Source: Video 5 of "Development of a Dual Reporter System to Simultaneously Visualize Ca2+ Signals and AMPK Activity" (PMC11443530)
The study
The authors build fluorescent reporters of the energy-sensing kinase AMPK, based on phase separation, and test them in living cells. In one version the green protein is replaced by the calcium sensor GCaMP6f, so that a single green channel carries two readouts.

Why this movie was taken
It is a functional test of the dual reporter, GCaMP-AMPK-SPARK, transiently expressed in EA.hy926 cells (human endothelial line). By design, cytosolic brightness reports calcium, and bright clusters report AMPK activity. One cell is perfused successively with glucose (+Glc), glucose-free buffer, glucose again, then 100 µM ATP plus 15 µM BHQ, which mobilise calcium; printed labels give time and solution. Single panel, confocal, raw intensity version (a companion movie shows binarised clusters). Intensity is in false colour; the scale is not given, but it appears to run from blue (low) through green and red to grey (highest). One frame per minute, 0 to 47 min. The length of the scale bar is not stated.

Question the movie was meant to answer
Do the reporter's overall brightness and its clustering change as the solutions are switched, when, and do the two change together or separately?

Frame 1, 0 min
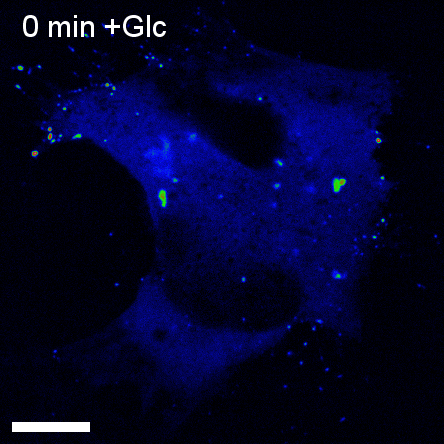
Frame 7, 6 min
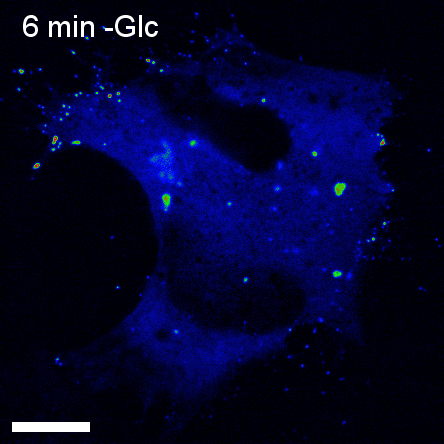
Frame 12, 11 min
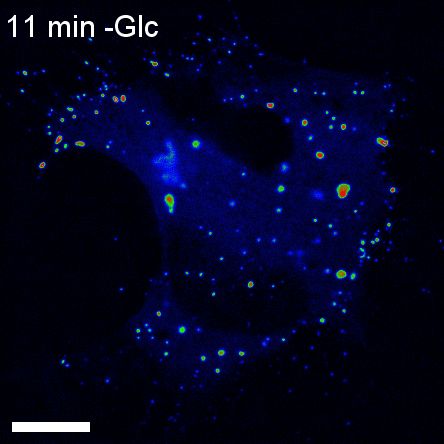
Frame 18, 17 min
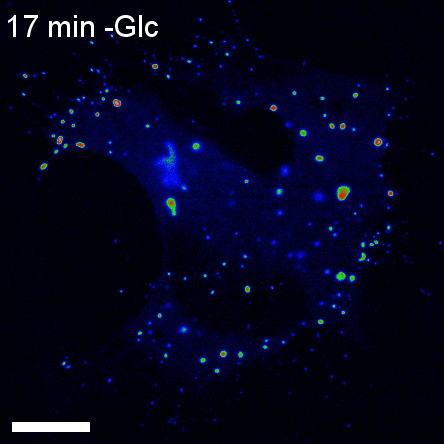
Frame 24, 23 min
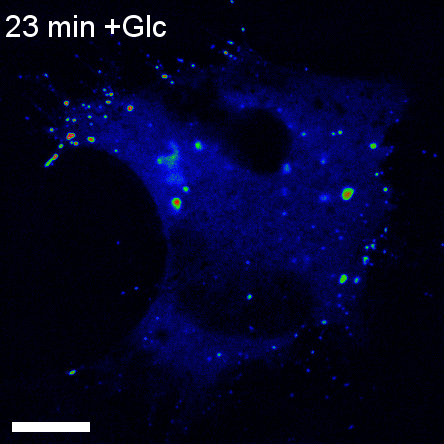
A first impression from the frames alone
Faint bodies that barely respond to starvation brighten strongly with calcium. Seen: several soft, dim spots exist from the start and stay dim and blurred from 8 to 17 min, while dozens of sharp droplets form around them. At 33 min spots at matching positions, including the pair, become bright, some with saturated centres. Inference: there may be a second class of reporter body that is calcium-sensitive but accessible to little AMPK-driven growth, such as reporter on an organelle or in an inert aggregate. Alternatively they are out-of-focus bodies simply made visible by the GCaMP gain. If real, they would inflate the AMPK cluster count during calcium signals.

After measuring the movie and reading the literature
Blurred spots behave like the other droplets
In one cell, three blurred spots thought to ignore sugar starvation all brightened at its onset, and the two that could be followed later rose with calcium only slightly more than the cytoplasm around them, so there is no good sign of a second kind of structure.

Droplets of GCaMP-AMPK-SPARK contain the calcium sensor, so any droplet should brighten when calcium rises, even with no change in kinase activity. The question was whether a few blurred bodies form a separate class that ignores starvation. The decisive tests (z-stacks, a phospho-dead GCaMP reporter, a calcium-insensitive reference) are not available, and none of the five other movies can stand in for them. What follows is three bodies in one cell.

The false colours were turned back into intensity. The bodies are real and blurred. But 3 of 3 brighten in starvation: 1.94-fold for the body beside the large one, 4.2-fold and 1.46-fold for the pair, against 1.73-fold for the large body itself. For the two followed throughout, the rise comes at frames 8-9, with their neighbours. These responses are low among all 67 bodies, but many of those are new droplets. Among 42 bodies that already existed, they lie near the middle. The pair fades after glucose; the first body does not (30.2 against 31.9), which is a point against calling it fully ordinary.

The match at 33 min is partly mistaken: the saturated spot near the pair is another droplet, sharp since frame 25, and the left member had already been lost. The two bodies that can be followed gain 5.0- and 4.9-fold, or 1.15 and 1.38 times the local cytosol. This is a small surplus that growth or a non-linear export could give. Blur does not predict gain among 34 unsaturated bodies.

Why they look blurred is not settled. Dim blurred bodies are common in an EGFP movie, which suits defocus. But the first body widens in starvation, narrows in glucose and widens again with calcium. That argues against a fixed body simply out of focus and suits growth. Either way it responds to starvation, which is what the second-class idea denies.

The worry about inflated counts is only partly borne out. In the binarised movie the first body is segmented in 1 of 33 frames before calcium and 15 of 15 after. Of 131 new clusters at 33 min, 26 overlie an earlier faint excess, with 6-7 expected by chance; but starvation onset, without a calcium gain, gives 14 of 81. Inflation by calcium gain is therefore not shown, and the authors counted with two thresholds. Fig. 3B shows this cell without marking the bodies. The second class is not supported; interest is low.

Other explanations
1. Second class, calcium-sensitive but closed to AMPK-driven growth (organelle-bound or inert aggregate): about 5%. For: low responses among all 67 bodies; A does not fall after glucose; gain slightly above cytosol. Against: 3 of 3 respond to starvation; A widens then; near the middle of the 42 pre-existing bodies.
2. Pure static defocus with GCaMP gain, no growth: about 10%. For: broad low-contrast profiles; similar bodies in EGFP. Against: A's width follows the solutions.
3. Focus drift producing the starvation rise: unlikely as sole cause, because the rise comes at f8-9 with neighbouring bodies; not excluded without z-stacks.
4. Chance overlap or mistaken identity: explains the bright left member of the 'pair' at 33 min, but not A or B2, which were followed.
5. Colour-table illusion: contributes to the first impression; the scale hides a doubling within blue.

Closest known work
PMC11443530 (opened, in part; the source): nearest. Same cell; reports clusters with starvation, dissolution, more clusters with calcium, and a two-threshold count. Not discussed in the parts read: blurred bodies. 
PMC12632607 (opened, selected passages; PINK1-SPARK preprint): same reporter design, puncta compared with mitochondria and lysosomes; other kinase, no calcium readout in those passages. 
PMC7168262 (search abstract only, not opened): Cx36-GCaMP gathered at gap junctions as a local calcium sensor. 
PMC12467888 (search abstract only, not opened): review of multiplexed biosensor imaging. 
Signaling reporter islands: known here only through the source's citation (ref. 13). 
Left as new: nothing biological; only the description of a few bodies in one cell.

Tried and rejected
Free Gaussian fits: sigma, amplitude and background traded off, so apertures and ring/core were used. An earlier statement that A simply sharpens with time was withdrawn: width follows the solutions. B1's track jumps to B2 after f26, so B1 is not used for late glucose or calcium values. The largest body saturates at 33 min, so its calcium gain is only a lower bound. Following blurred bodies into focus in the EGFP movie: tracks swapped identity, not used. HeLa cell 4: too few clusters left. The population test gave B1 and B2 one shared entry.

